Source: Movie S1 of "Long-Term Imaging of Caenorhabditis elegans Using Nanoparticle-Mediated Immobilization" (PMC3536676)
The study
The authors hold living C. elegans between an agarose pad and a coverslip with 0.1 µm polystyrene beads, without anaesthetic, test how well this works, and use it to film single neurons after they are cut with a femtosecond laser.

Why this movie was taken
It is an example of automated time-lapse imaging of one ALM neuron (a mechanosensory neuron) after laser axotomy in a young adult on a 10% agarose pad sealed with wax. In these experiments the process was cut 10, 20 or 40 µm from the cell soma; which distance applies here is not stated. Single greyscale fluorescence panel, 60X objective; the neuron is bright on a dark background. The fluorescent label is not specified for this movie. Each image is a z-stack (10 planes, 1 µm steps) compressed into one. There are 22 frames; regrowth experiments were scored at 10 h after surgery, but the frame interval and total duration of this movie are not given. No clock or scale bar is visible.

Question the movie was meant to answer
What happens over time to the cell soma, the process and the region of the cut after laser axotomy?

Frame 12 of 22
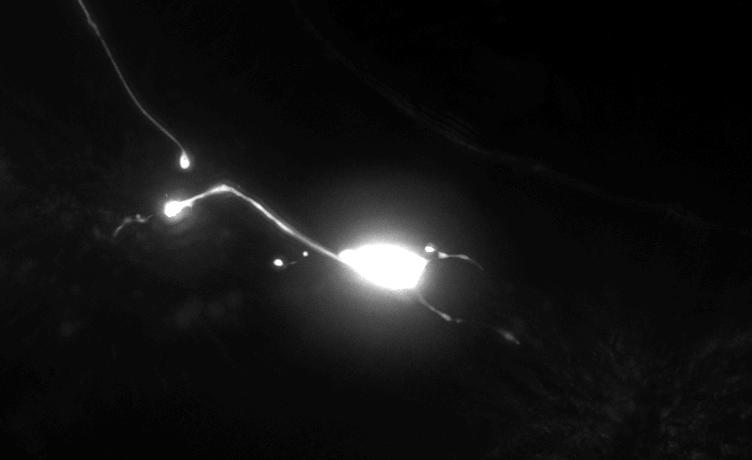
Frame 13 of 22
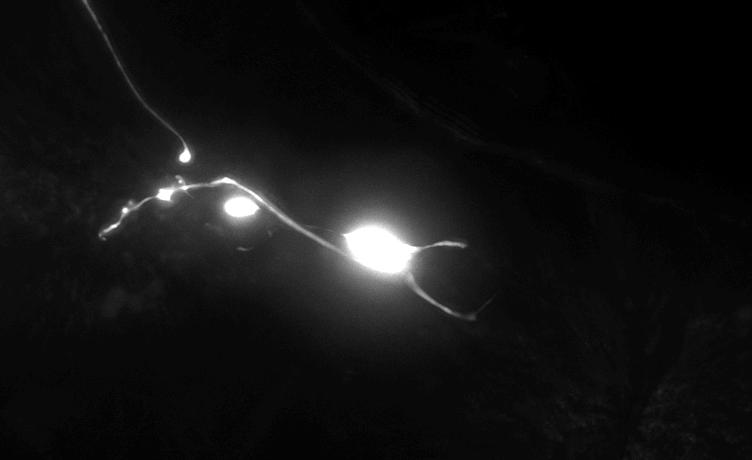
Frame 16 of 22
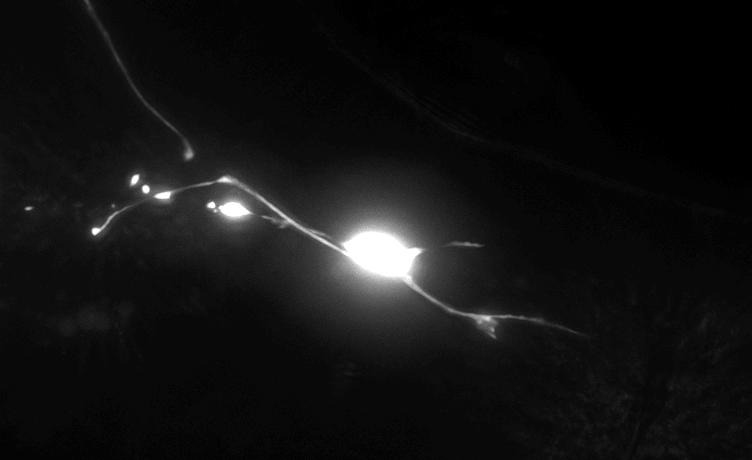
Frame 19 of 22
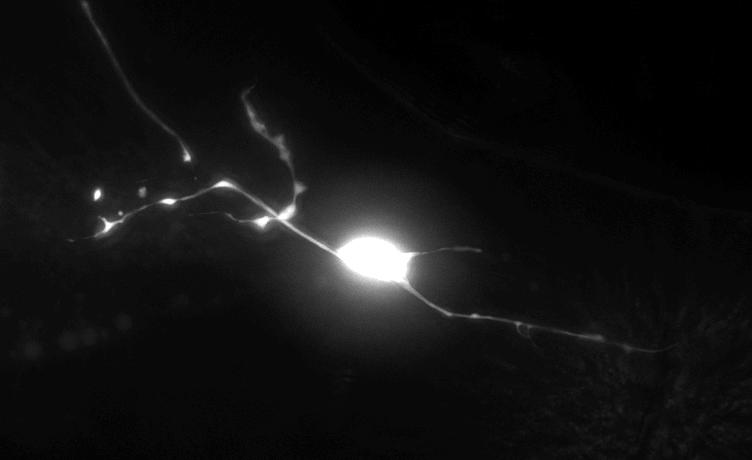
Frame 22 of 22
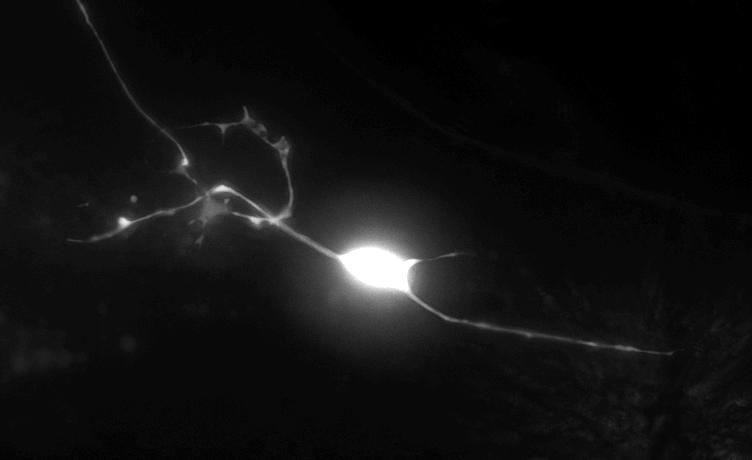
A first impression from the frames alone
A broad sheet from the secondary neurite apparently bridges to the distal cut end. Seen: the small bulb beside the shaft puts out a dim, spiky sheet by frame 21, and by frame 22 a beaded thread spans from the sheet region to the distal cut end. Inference: a detour neurite from the soma, not the original stump tip, may make first contact with the severed fragment. The thread could also have grown from the distal end or the elbow, because the sheet, elbow and thread overlap in projection. Known: severed C. elegans axons can rejoin by membrane fusion, and contact alone is not fusion. Rejoining through a second neurite would be an unusual route.

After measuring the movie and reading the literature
Cut worm neuron's late thread nears severed piece
In the last frame of the film a thin beaded thread crosses the gap between a cut worm neuron and its severed piece, near a spreading growth sheet, but the film cannot show which branch made the thread or whether the two pieces joined.

The decisive tests, separate z-planes, later frames and label transfer, cannot be run here, so contact and fusion stay open. What follows is one neuron in one movie.

After its process is cut, this ALM neuron regrows in several places at once. The stump forms an elbow and sends one outgrowth away from the severed axon. From the front of the soma a bulb on a thin stalk appears at frame 8. Later a second strand lies beside the old shaft, leading to a bright bulb. It is detected in 8 of the 10 frames 13-22 and in 0 of 10 in frames 1-10; it is not resolved in frames 19 and 22. The two bulbs are probably one neurite, but the link is lost around frame 12 and is inferred; the root at the soma is hidden by glare.

At frame 18 this neurite throws a loop over the shaft, and by frames 20-22 it spreads a dim spiky sheet below the elbow. Frame 21 shows a faint detached streak in the gap to the severed axon. Frame 22 shows a beaded thread across it, contrast 23-41 grey levels over most of the distal half and 6-9 near the stump, against a blank-area 99th percentile of 3. Measured relative to the severed end, earlier frames show no continuous thread, only one dot in frame 19. The first reader's observation is confirmed, and the thread is also visible in Fig. 5A.

Its origin is not settled. Sheet apex, stump outgrowth and thread meet at one point in projection. Against the sheet, the frame-21 streak points at the stump. The severed end also gains a skirt and a side twig in frame 22: its own sprouting, as known in ALM, or an arriving filopodium spreading over it. I favour the secondary neurite (about 40%) over the stump (33%), the distal end (22%) and chance overlap (5%).

In frame 22 another tip of the same neurite extends toward the severed shaft, fading to the noise limit within about 10 px. Nothing shows fusion: the severed shaft stays at about 34 in frames 20-22, a weak test.

The text passages read do not mention reconnection. Fig. 5A brackets the loop and sheet as growth 'from lesion', though the movie suggests a soma origin; whether this affected scoring is unknown. The nearest paper, PMC3358320, already reports ALM reconnection and distal sprouting. What is left as new is only the possible route through a soma-derived neurite. Two central fusion papers could not be opened.

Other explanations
1. Filopodium from the stump outgrowth or elbow (about 33%). For: the frame-21 streak leads to the stump near (205,191); the weak last stretch of the frame-22 thread still exceeds the control limit up to the stump. Against: stump-side contrast is -5.6 to 2.4 in frame 21, so no attachment is seen; the sheet apex coincides in frame 22.
2. Sprout from the distal end (about 22%). For: the distal end gains a skirt and side twig in frame 22; the thread is brightest on the distal half; distal-end sprouting is documented in ALM. Against: documented mean onset is about 1 h after the cut, whereas this is at the end of the film; the first streak is detached from the distal bulb. An arriving filopodium flattening on the distal end would look the same.
3. Chance overlap at different depths, or a debris thread (about 5% as the whole explanation). For: projection of ten 1-micron planes; free bright fragments, including the frame-19 dot on the same line. Against: an aligned, growing thread across frames 21-22.
4. Video artefact or display noise: rejected. Contrast is about ten times the blank-area 99th percentile, and the thread is visible in Fig. 5A.
5. Completed axonal fusion: not supported; distal shaft flat (a weak test) and the film ends.

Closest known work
Nearest: PMC3358320 (opened). Femtosecond-cut ALM, 20 microns from the soma, time-lapse; exploratory filopodia, distal-end sprouting, reconnection of the two ends tested by photobleach recovery; its Movie S1 notes posterior-process outgrowth. Same neuron, injury and proximal-distal rejoining. Left as new: only the possible route, contact through a soma-derived second neurite, which the passages read do not describe and this film does not prove.
PMC5575036 (opened): scores ALM/PLM reconnection as visual proximity or contact, separate from fusion; no soma-derived route in the passages read.
PMC7255867 (opened): PLM axonal fusion, proximal regrowth rejoins the distal segment; branching and fusion increase with age. Different neuron and route.
PMC6347329 (opened): touch neurons can regrow axons from somas alone; repair by rejoining a distal fragment considered unlikely there.
PMC8989329 (abstract only): PVD dendrites reconnect after sprouting.
Neumann 2011 and Abay 2017 could not be opened, so a prior account there is not excluded.

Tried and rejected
Noise or compression: rejected by blank-area controls and by bulb-registered earlier frames. Distal shaft brightening as a sign of fusion: none, frames 20-22 flat at about 34; it varies 26-44 between frames, so the test is weak. Attachment of the frame-21 streak: contrast falls near or below the control limit on both sides, so growth direction is not resolved. First two-strand test at four columns was mixed, with single peaks at several columns; repeated at 16 columns with a clean 0 of 16 control in frames 1-10, it still fails in frames 19 and 22. Stump brightness around the crossing does not separate stump from sheet. The wording of shapes (sheet, skirt, loop) rests on inspection of enlarged frames.

